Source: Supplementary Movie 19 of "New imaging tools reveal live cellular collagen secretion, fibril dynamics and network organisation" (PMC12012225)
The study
The authors tag the type I collagen α2 chain with the bright green-yellow fluorescent protein mNeonGreen (mNG-Col1α2) and use live microscopy to follow collagen from inside cultured human cells to the extracellular matrix.

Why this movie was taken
It is one of a set of long time-lapses of collagen deposited outside living Saos-2 osteosarcoma cells, which also make their own unlabelled type I collagen. Cells were transfected with mNG-Col1α2, given ascorbic acid and grown on fibronectin-coated glass. The only label is mNG-Col1α2, shown in inverted grey: darker means more labelled collagen. The cells themselves are not labelled separately. Single panel, a small cropped field, spinning-disk confocal, 100x objective. One frame every 5 min; 84 frames. No scale bar or readable clock is visible in the two frames checked.

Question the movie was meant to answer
How do labelled collagen fibrils appear, change shape and become arranged relative to one another over several hours?

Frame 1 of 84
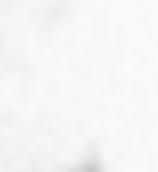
Saos-2 cells build type I collagen as a triple helix, normally two α1 chains and one α2 chain, so mNG-Col1α2 enters the helix alongside the cell's own chains. Ascorbic acid supports the prolyl hydroxylases that stabilise this helix in the ER. From other work, procollagen then passes through the Golgi and is secreted, its propeptides are trimmed, and the molecules assemble into fibrils, with fibronectin and integrins helping to set where. Cells can then pull, bend and align those fibrils through adhesions and actomyosin. The movie asks how fibrils appear, change shape and become arranged over about seven hours; because unlabelled collagen is also made, mNG-Col1α2 reports only part of the matrix.

At the start this patch holds no resolvable labelled fibril network. The strongest mNG-Col1α2 signal is a diffuse, tapering patch cut off by the field edge. It is probably procollagen inside a neighbouring cell, perhaps in the ER of a protrusion, though collagen outside the focal plane could look the same without a cell marker. A few very faint, blurred smudges elsewhere could be sparse deposits or defocused material. Nearly all the matrix label seen later must therefore be deposited here, carried in or brought into focus, and unlabelled fibrils may already be present.

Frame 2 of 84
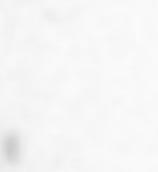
Labelled collagen here is still mobile rather than built into a fixed matrix. Within five minutes the tapering mNG-Col1α2 patch at the field edge has gone, and a separate, blurred oval patch has appeared near another edge, where there was almost no signal before. Assembled fibrils anchored to fibronectin would not be expected to vanish this fast, and the new patch has no fibrous shape, so neither is good evidence of fibril assembly.

More likely, collagen-containing cell protrusions are extending and retracting at the margins, or labelled cell fragments or aggregates are drifting through the medium above the glass. One object could have moved between the two sites, but the sampling is too coarse to tell. The loss of the first patch makes my earlier preference for ER in a neighbouring cell less secure: a stable cell body is unlikely, though a mobile protrusion remains possible. The rest of the patch still has no resolvable labelled fibrils.

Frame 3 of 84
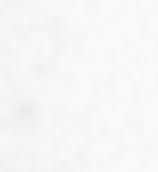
Labelled collagen in this patch is still transient and has not yet been built into a lasting matrix. The oval mNG-Col1α2 patch seen five minutes ago has gone from its place near the field edge, and a much weaker, more diffuse patch now lies a short way further into the field. If these are one object, it moved and either rose out of the focal plane or lost signal; they could equally be two separate objects.

Three frames running without a labelled structure holding its position favour loose material, such as secretory-cell fragments or collagen aggregates drifting above the glass, over a protrusion rooted in a neighbouring cell, though a fast-moving protrusion is not excluded. The few other smudges are barely above background and do not match those in the previous frame, so I would not call them nascent fibrils. Fibril nucleation on the fibronectin coat, if under way, remains below detection or unlabelled.

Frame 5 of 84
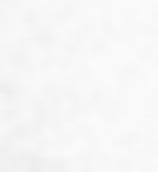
Labelled collagen has still not been laid down as a lasting matrix in this patch. The weak, diffuse mNG-Col1α2 patch of ten minutes ago was gone by the frame in between, and the faint smudges present now, including one at the field edge, do not match those of either earlier frame. Fibrils held by fibronectin and integrins should keep their place from frame to frame and gain signal as molecules add on; nothing here does either.

The loss of the patch within five minutes again fits loose labelled material passing through the focal plane, though its identity stays unknown. The remaining smudges are close to background and could be noise, so they do not show secretion or fibril nucleation. Saos-2 cells nearby may be secreting collagen, but any fibrils here are unlabelled, too sparsely labelled to detect, or out of focus.

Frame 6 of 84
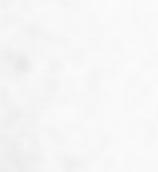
Labelled collagen has still not formed a fibril or a lasting deposit here. A faint, rounded mNG-Col1α2 patch now lies a little inside the field, near the side where a smudge sat at the edge five minutes ago, and that smudge has faded. The patch could be the same loose object displaced, or a second one coming into focus. A barely detectable smudge lay close to this spot in the previous frame, so early accumulation at a fixed site is possible, but only persistence and further gain in the coming frames would support it.

The background is slightly stronger on this side of the field in both frames. That could be out-of-focus light from collagen-rich secretory compartments in a Saos-2 cell just outside the crop, or simply uneven illumination. A nearby cell would offer a local source of procollagen, but secretion itself is not visible.

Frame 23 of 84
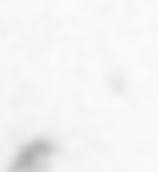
A larger labelled structure has now reached into this patch, but almost two hours in, collagen is still not a lasting matrix here. A broad, curved mNG-Col1α2 band crosses the field edge, the largest signal since frame 6; a compact spot at the edge at frame 7 was at least as strong but gone five minutes later. Over the preceding 25 minutes, weaker signal kept recurring along this edge at shifting positions, and the band entered within the last five minutes.

In other time-lapses of this experiment, single fibril tips usually advance about half their blurred width in five minutes and at most nearly twice that width. This band came in faster, so movement or entry into focus probably contributed, but fibrils growing in from outside the crop are not excluded. A Saos-2 cell pushing in a procollagen-loaded protrusion, a bent fibril bundle or a drifting aggregate would all fit its blurred outline.

Earlier labelled objects were transient: a bent streak at frame 16 had given way to compact spots five minutes later, and those were gone by frame 19. The rounded patch of frame 6 has not persisted either, which weakens my suggestion of early accumulation there.

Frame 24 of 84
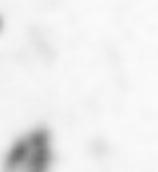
The labelled structure has stayed in this patch and grown stronger, the first here to hold roughly its place from one frame to the next. Its leading end lies slightly further into the field, and the curved band is now a blunt arch, with two mNG-Col1α2-rich limbs running out of the field and weaker signal between them. The second limb was only faintly visible five minutes ago, so most of the change is there.

The change of shape argues against a stiff bundle sliding in unchanged. Two collagen strands meeting at their tips, or one folded bundle, would give two limbs with a weaker gap between them. In fibroblasts, fibrils grow out from the plasma membrane into the extracellular space (PMC12595305), so a growing bundle held by a Saos-2 cell outside the crop is plausible, as is a bundle being pulled in. A procollagen-loaded protrusion would look much the same without a cell marker. The signal nearly doubled in five minutes, which suggests movement or rising into focus as well as any added collagen.

Two very faint elongated streaks elsewhere, one overlapping the site of the previous faint oval, are fibril-like in shape. They are close to background, so only persistence would support fibrils.

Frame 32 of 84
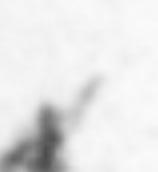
Labelled collagen now persists in this patch and is sending out new length. The arch from frame 24 has kept its base near the field edge for 40 minutes and gained mNG-Col1α2 signal. From frame 25 a thin extension grew obliquely from its tip over about 15 minutes, weakest at its leading end. It then swung upright and hooked. The upright part shortened and thickened into a dense stub, while a fainter oblique segment appeared beside it and lengthened, joined to the stub only by weak signal.

A root that stays put and a weaker, advancing tip are what a fibril elongating at its end would show, and other time-lapses of this experiment contain fibril tips that advance at a similar pace. In fibroblasts, fibrils are tethered to the plasma membrane at one end and secreted collagen feeds their growth (PMC12595305). The swinging and hooking need something more: a flexible bundle folding while cells pull on it, with overlapping folds thickening the stub, is the likeliest cause, though no cell or force is visible. The oblique segment may be the folded bundle's far end or a separate fibre. One cell protrusion retracting as another extends remains possible. The two faint streaks did not persist, so they do not support fibrils there.

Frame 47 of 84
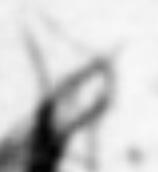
Labelled collagen has built a connected, lasting network by extending, folding over and sending out new strands. At frame 33 the oblique segment was joined to the stub by a kinked link; five minutes later stub, link and segment had straightened into one longer strand. Its tip hooked at frame 36 and had curled back toward the base by frame 37, while a fainter strand beside the base appeared and met it. By frame 41 the two formed a closed loop, the oblique segment having become its upper limb. The kinking and straightening fit one flexible bundle coming under tension, probably from a cell.

New strands then grew from points on this framework. One rose from the bundle's tip from about frame 35, one left the lower limb at frames 39-40 and reached the field edge by about frame 43, and a faint oblique strand and a short spur came from the loop's far end. A junction is forming on the lower strand, where a weak fibre crosses it. The loop's layout has held for at least 25 minutes, as expected of assembled matrix, so a retracting and extending protrusion now looks unlikely.

The base carries more mNG-Col1α2 than at frame 32, by more than its recent fluctuations. Added molecules, fibrils gathered side by side and better focus could each contribute. A compact spot, new in the last two frames and in different places, is probably loose material.

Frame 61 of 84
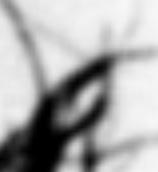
Collagen is now reinforcing the existing network and growing new strands out from it. The loop kept its layout over 70 minutes while its limbs and the segment closing its far end each about doubled in mNG-Col1α2, and the base broadened. The faint oblique strand stayed level over the last hour, so a general change in focus or brightness is unlikely to explain this. Probably newly secreted collagen is adding to established fibrils, or more fibrils are bundling alongside them.

Three strands lengthened from fixed roots, one after another. The bundle-tip strand reached the field edge by about frame 51. A side branch left the strengthening node on the lower strand at about frame 52 and reached the edge by frame 57. At the loop's far end, the short spur gave way to shifting, fanned ends; one then lengthened roughly in line with the upper limb and reached the edge between frames 57 and 60, while fainter ends stayed separate.

Each advanced by roughly half a strand's blurred width every five minutes, the pace of elongating fibril tips in other time-lapses of this experiment. With roots in place and tips advancing, growth at the tip is the likeliest reading. Pulling by cells could still guide the ends, and a strand settling into focus could exaggerate the speed. Stable nodes with mobile free ends suggest flexible fibrils held at their junctions.

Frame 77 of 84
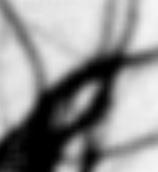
Collagen is now reinforcing the loop's far end and turning it into a branched junction, with the network layout unchanged over 80 minutes. The weak segment that closed the loop had come close to the limbs in mNG-Col1α2 by about frame 70. The signal is close to saturation there, as it already was in the limbs, hiding any further gain.

The fainter fanned ends have become two continuous strands reaching the field edge. One lengthened from the junction to the edge between frames 61 and 64, at the same pace as the earlier strands, again as tip growth would look. The other was a faint streak separated from the junction, and joined it at about frames 68-70. The strand in line with the upper limb thickened. Most of the rearrangement was done by frame 72; since then the layout has stayed steady while the outer strands kept gaining label. The tip strand changed little and a faint oblique strand gained nothing, so a general brightness change is unlikely, though local focus could contribute.

The junction has filled in and spread outward between the strand bases. Probably neighbouring fibrils are bundling there as new collagen adds on, with tension perhaps keeping the outer strands apart.

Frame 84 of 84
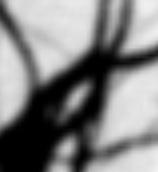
Collagen is now consolidating the network rather than rearranging it. Every branch and junction keeps its arrangement, and the small shifts of the whole network go back and forth between frames, so they do not show cell pulling. The strands leaving the far junction, the bundle-tip strand and the lower strand's side branch all carry more mNG-Col1α2. In the two upper strands the gain ran through to the last frame, and their edges became no sharper, so better focus is unlikely to be the main cause, although single-frame jumps suggest some focus fluctuation. Haze between the strands also rose, which accounts for part of it. The faint oblique strand again gained little. Addition of new collagen or sideways bundling would produce this selective, continuing gain.

The loop's outer side has straightened, and a weaker strand beside it now runs more clearly to the lower node. This may be a fibre bridging the two junctions, perhaps under tension, while the tip strand stays bowed.

Over seven hours, then, mobile labelled material gave way to a flexible bundle that folded into a loop, sent out lengthening strands and became a stable, branched network. The first nucleation of a fibril was never resolved.

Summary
Saos-2 cells incorporate mNG-Col1α2 into type I collagen. From other work, they secrete it as procollagen, which is trimmed, assembles into fibrils and is arranged by cell adhesions and traction. For almost two hours (frames 1-22) this patch held only faint, transient label, probably loose material. At about 1 h 50 min (frame 23) a labelled structure entered from the field edge. Over the next 45 minutes it kept its base while an extension grew from it, swung, hooked and folded, like a flexible bundle. It then straightened into a longer strand (frame 34), whose tip curled back and met a second strand to close a loop by 3 h 20 min (frame 41). That layout lasted. New strands lengthened from fixed points on it, one after another, between about 2 h 50 min and 5 h 15 min (frames 35-64), while limbs, base and junctions gained label. The loop's far end had become a branched junction by about 5 h 55 min (frame 72). To the end (6 h 55 min), the network mainly consolidated, probably as new collagen added to existing fibrils and neighbouring fibrils bundled.

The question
The movie answers most of this. New strands appear as outgrowths from existing collagen: the root stays put while a weak tip advances, typically by about half the strand's blurred width every five minutes, the pace of elongating fibrils in other time-lapses of this experiment. Shape changes come mostly early, as the bundle kinks, straightens and folds into a loop (frames 27-41). Arrangement follows, with strands branching at lasting junctions (frames 40-72), and reinforcement continues to the end. The kymograph through the base agrees: signal arrives abruptly near frame 23, fluctuates while rising, then stays near saturation from about frame 57. How the first fibril nucleates is not answered, because the founding structure came from outside the crop or another focal plane. Without a cell marker or depth series, tip growth is the likeliest cause of lengthening but pulling and refocusing cannot be fully separated from it, and unlabelled collagen is invisible.

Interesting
1. Lasting label built up on and grew out from the arriving structure, while the open areas stayed nearly free of resolvable separate fibrils. Existing collagen may be a better site for assembly than bare fibronectin. I am moderately sure of the pattern, less of the cause. Test: add a second-colour collagen later and map whether it enters at tips or along strands, with fibronectin co-labelled.

2. The loop's opening narrowed between frames 47 and 84 as its limbs thickened, so the limbs may be zippering together. Confidence is low to moderate, since saturation and blur also shrink the gap. Test: use unsaturated, super-resolution depth series, with and without blocking myosin.

3. Mobile, fanned ends at the loop's far end became steady strands spreading from one junction. Their outer ends may have been captured by cells or matrix, putting them under tension. Confidence is moderate for the stabilisation, low for tension. Test: label cells and adhesions, then cut single strands by laser and measure recoil.

